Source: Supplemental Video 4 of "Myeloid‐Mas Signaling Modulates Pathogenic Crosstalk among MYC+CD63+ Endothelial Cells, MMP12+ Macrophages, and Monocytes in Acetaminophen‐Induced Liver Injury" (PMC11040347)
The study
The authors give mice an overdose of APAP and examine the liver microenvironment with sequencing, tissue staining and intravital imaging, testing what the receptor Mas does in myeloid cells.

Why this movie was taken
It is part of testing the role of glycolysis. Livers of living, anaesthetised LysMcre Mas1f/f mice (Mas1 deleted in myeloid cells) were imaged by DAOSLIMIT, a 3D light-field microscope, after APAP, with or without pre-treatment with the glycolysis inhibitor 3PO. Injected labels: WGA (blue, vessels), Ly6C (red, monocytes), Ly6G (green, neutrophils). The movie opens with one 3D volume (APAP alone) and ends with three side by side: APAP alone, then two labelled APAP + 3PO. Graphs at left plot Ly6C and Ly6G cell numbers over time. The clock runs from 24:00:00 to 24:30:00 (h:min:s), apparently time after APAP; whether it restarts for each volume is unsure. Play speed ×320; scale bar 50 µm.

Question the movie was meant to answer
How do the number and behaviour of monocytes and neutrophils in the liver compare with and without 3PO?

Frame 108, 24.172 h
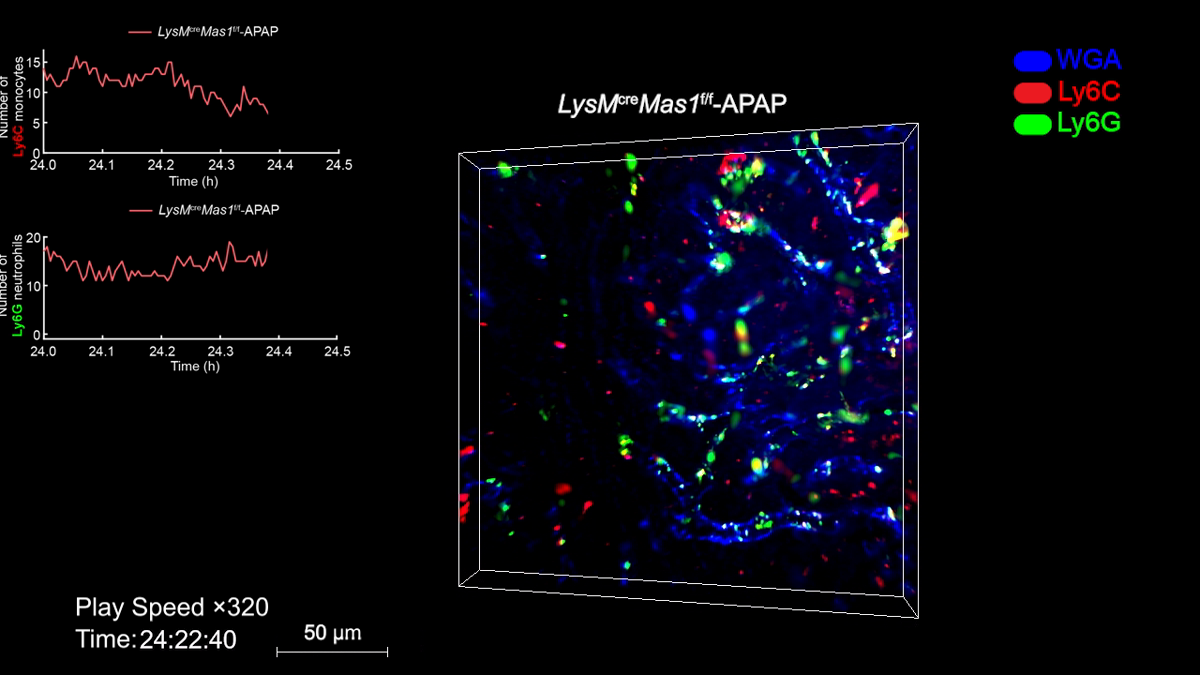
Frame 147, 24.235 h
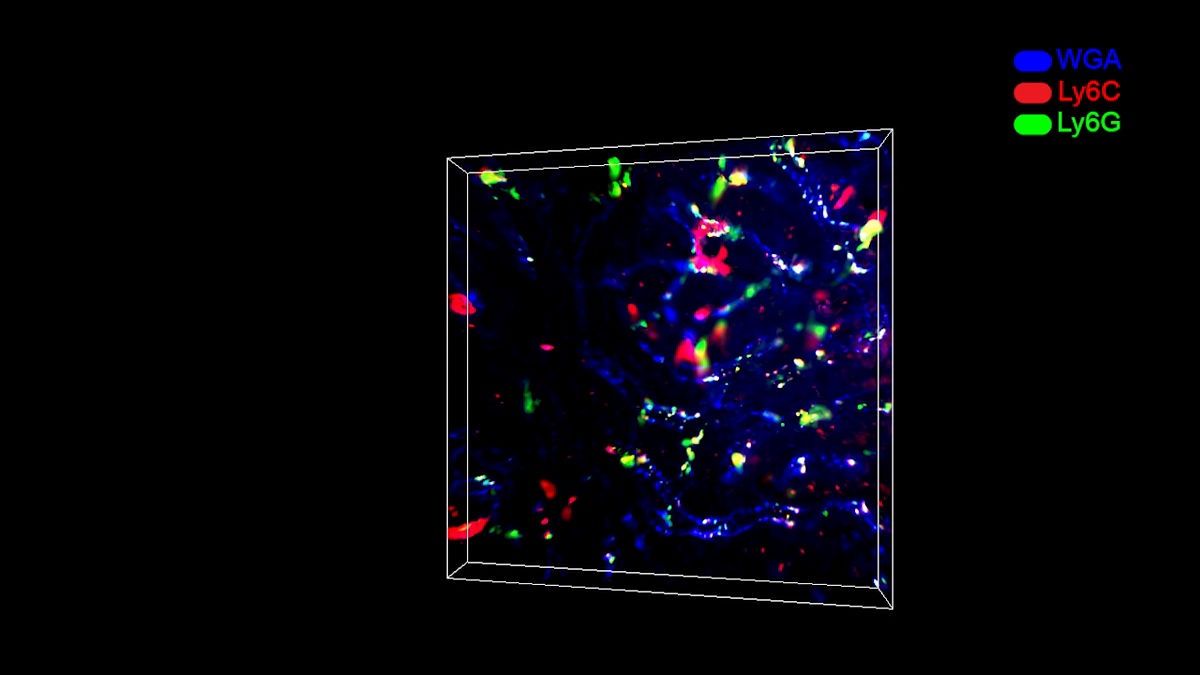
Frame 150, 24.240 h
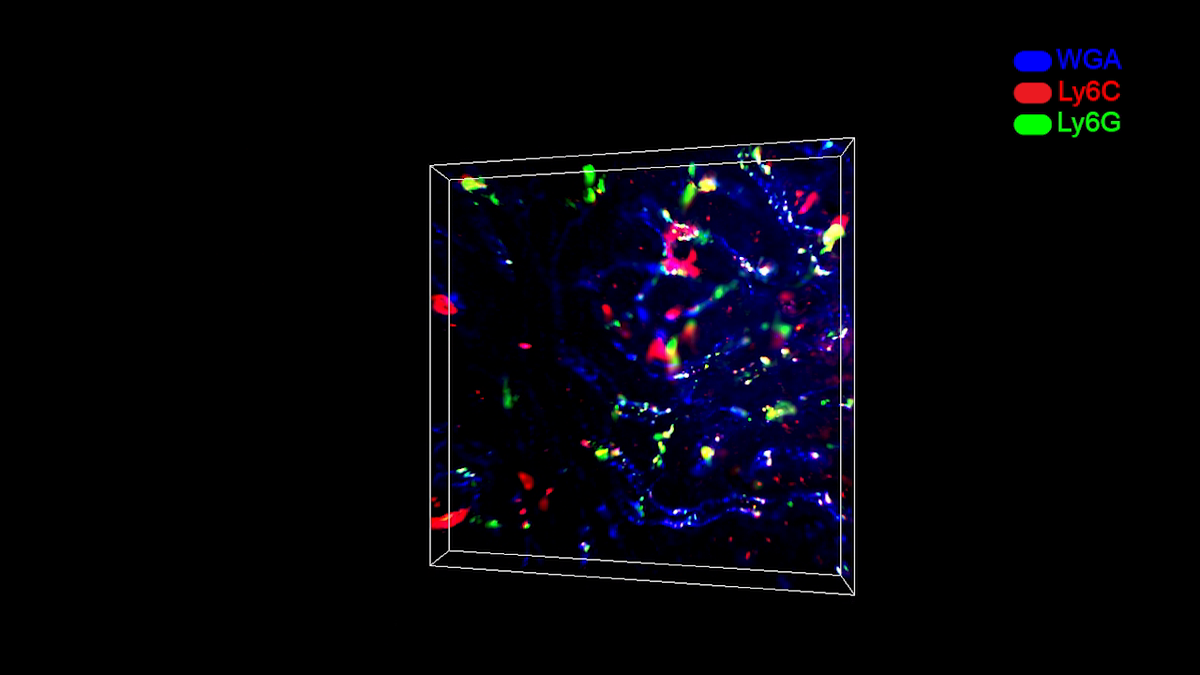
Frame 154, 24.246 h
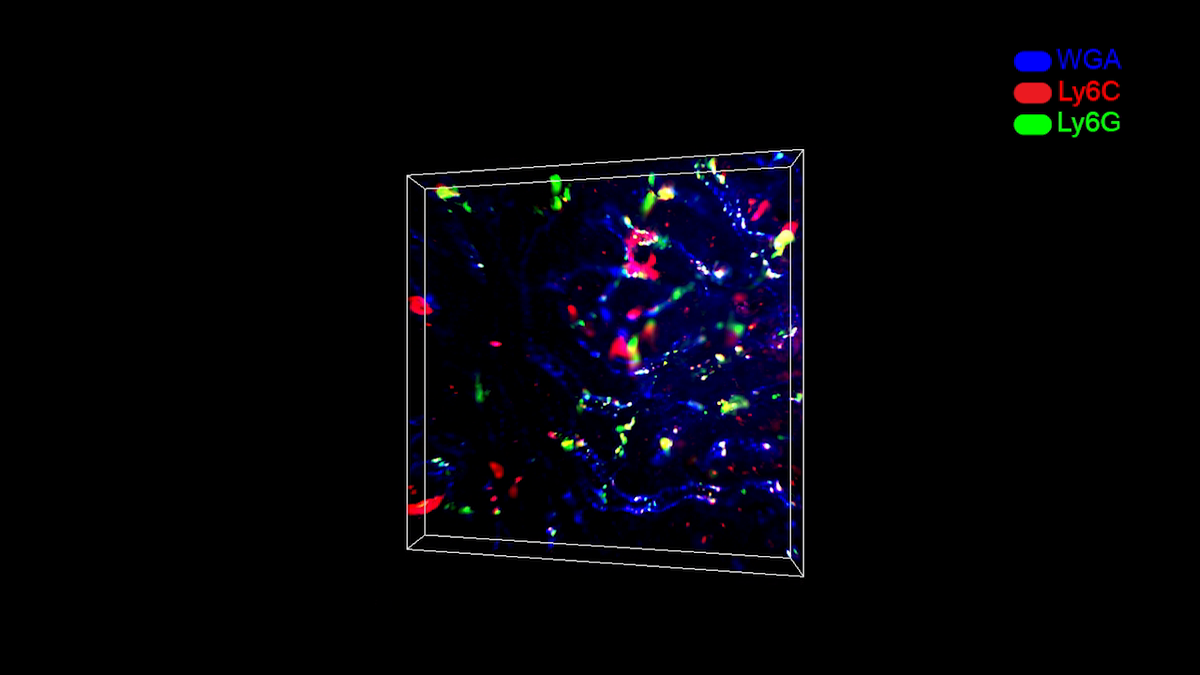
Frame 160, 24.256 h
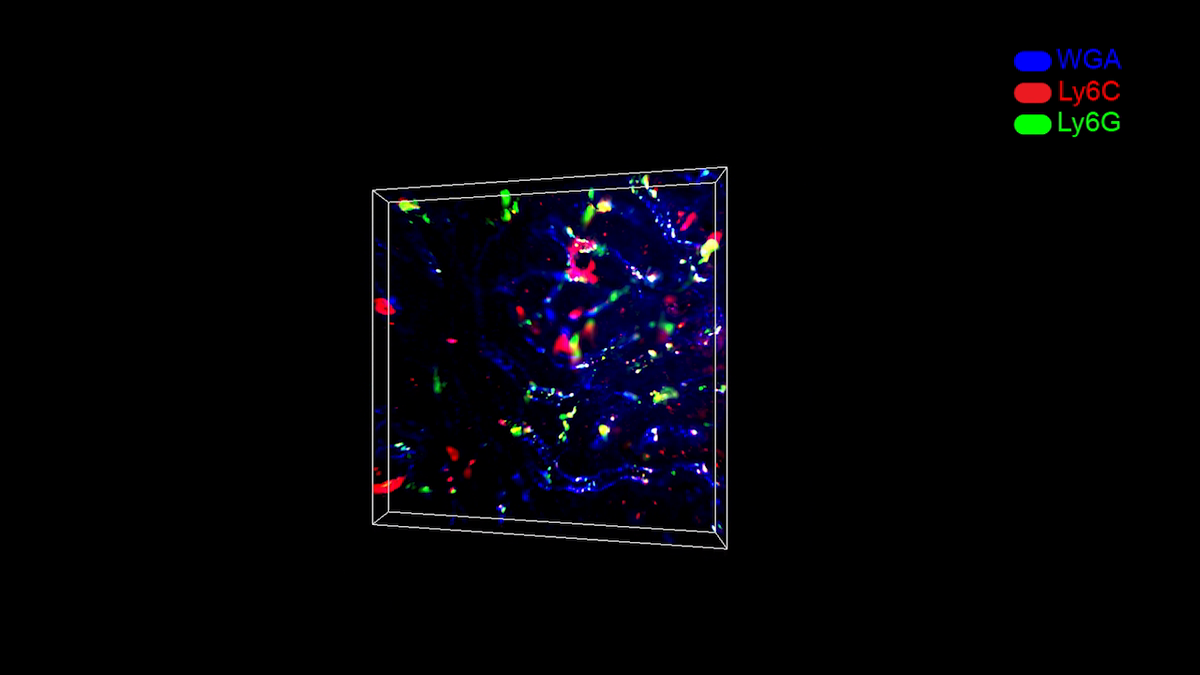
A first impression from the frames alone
A Ly6C cell moves onto Ly6G-bearing bodies until its outline surrounds them. Seen: the Ly6G bodies are in place first. A Ly6C cell then appears at the vessel end near 24:26, moves about 13 µm onto them by 24:28, and by 24:30 several Ly6G spots lie inside one Ly6C outline. Established: monocytes and neutrophils share APAP lesions, and monocytes can promote neutrophil apoptosis and clearance. Inference: this could be capture of a dying neutrophil or its fragments. The recording ends before uptake could be shown, and overlap in depth would look the same.

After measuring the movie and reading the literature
Monocyte meets neutrophil-labelled bodies; eating not shown
In one acetaminophen-injured mouse liver, a monocyte emerged at the end of a small vessel and moved about 13 µm onto a waiting neutrophil-labelled body while a second such body travelled with its rear edge; two similar overlaps in other movies came apart again, so the movie does not show that a neutrophil was eaten.

Depth views, a death marker and the later outcome are all missing, so contact and uptake cannot be proved here. What follows is one event in one mouse, seen in projection.

A day after an acetaminophen overdose, monocytes and neutrophils crowd the damaged liver. The first reader saw a monocyte move onto neutrophil-labelled bodies and asked whether it was eating them. The event is real. A Ly6G body, perhaps one two-lobed neutrophil, had sat in a quiet area through most of the recording. A Ly6C cell emerged at the end of a WGA-lined vessel and moved 12.6 µm onto it. By the end the largest Ly6G blob lay 93-94% inside the Ly6C outline, but the upper spot only 17-28%.

A third, small Ly6G body had stayed at the vessel end for the preceding four minutes. It left as the monocyte left, kept 0.5-2.5 µm inside the monocyte's rear edge for about two minutes, and merged with the waiting body. This suggests touch, but the test for it was not decisive. Still Ly6G bodies left their sites in 1 of 32 places touched by a large Ly6C cell and in 2 of 202 untouched places over three movies, no significant difference. The body may have been pulled, or it may have moved by itself.

The signs that suggest eating fail their controls. The waiting lobe was Ly6C-positive before contact. Ly6G signal dims while covered but partly returns. In Video 1 a ring-shaped Ly6G cell dims by about 70% under a monocyte and is bright again afterwards. In Video 3 a monocyte overlaps a Ly6G network and draws back, with the signal kept. Both comparison events, 2 of 2, came apart; the one in Video 4 is cut off. My best reading is close, probably transient contact (60%), with uptake possible (20%) and dragging unproven.

The source paper uses these movies for cell counts; Figs 4G, S1E-F and S14G show stills and curves, and the passages I read do not mention this contact. The broader idea is known: in the same injury, PMC5451509 shows Ly6G+ neutrophils inside Ly6Chi monocyte-derived cells at 48 h in liver sections. What remains new is a live view of the approach at 24 h, plus a single, untested case of a Ly6G body travelling with a monocyte. Single-depth slices of the raw volume would decide contact; a longer recording with a neutrophil reporter and a death marker would decide uptake.

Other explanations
(a) Uptake of a dying neutrophil or fragments (about 20%). For: the bodies end mostly inside one outline and look more broken up; internalised Ly6G cells are published at 48 h. Against: Ly6G partly recovers by the end here and fully in Video 1 after being covered, so dimming is not digestion; 2 of 2 comparison overlaps come apart; no death marker.
(b) Overlap in depth only (about 12%). For: one fixed oblique view, and Ly6C cells enter and leave the rendered volume. Against: the joint motion, which is a single event.
(c) A neutrophil moving by itself behind the monocyte, or one partly Ly6C-positive neutrophil changing shape (about 8% as the whole account; as the cause of the joint motion it is a full rival to dragging). For: unaided departures in Video 3; the lobe is Ly6C-positive beforehand. Against: the match in timing and lag; the arriving cell body has little Ly6G.
Not supported: bleaching, repeated frames or drift.

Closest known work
Nearest, opened: PMC5451509. In APAP injury, Ly6Chi monocytes and neutrophils overlap in necrotic areas; Fig. 6G and Movie S2 (fixed-section z-stack) show Ly6G+ neutrophils internalised by Ly6Chi monocyte-derived cells at 48 h; without monocytes, late apoptotic neutrophils accumulate at 48 and 72 h. Same: organ, injury, cell pair. Differs: it proves internalisation in 3D; this movie shows only approach and overlap, live, at 24 h. Left as new: a live view of the approach, and 1 unproven case of a Ly6G body travelling with the monocyte.
PMC11994454, opened: live light-field imaging of neutrophil retractosomes in mouse liver, and NK-cell migrasomes left in spleen macrophages. No monocyte carrying Ly6G bodies in the passages read.
PMC3898614, abstract only: Ly6Clow monocytes scavenge particles in capillaries and recruit neutrophils in kidney.
PMC11971313, abstract only: intravital monocyte-neutrophil crosstalk in skin.

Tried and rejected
Ly6G loss as digestion: rejected, since it recovers. Yellow as proof of uptake: rejected, present beforehand. Holes in the red outline as phagosomes: area swings 0-32 px, unusable. First contact detector found the main and Video 3 events only patchily. First base-rate tracker missed the known event, so its result (1 untouched mover in 105 bodies in this volume) is not used as a negative; the second found the known event. Limits of the second: 18 px is a larger distance in Videos 3 and 1, which are shown smaller, only 12 sites qualified in Video 1, and 'touched' means within a few pixels at any time, not at departure. Red structure at (737,226), frames 1-29: too crowded to read. Replay at the end of the movie: my crop missed it. No rotated view of this volume was seen.

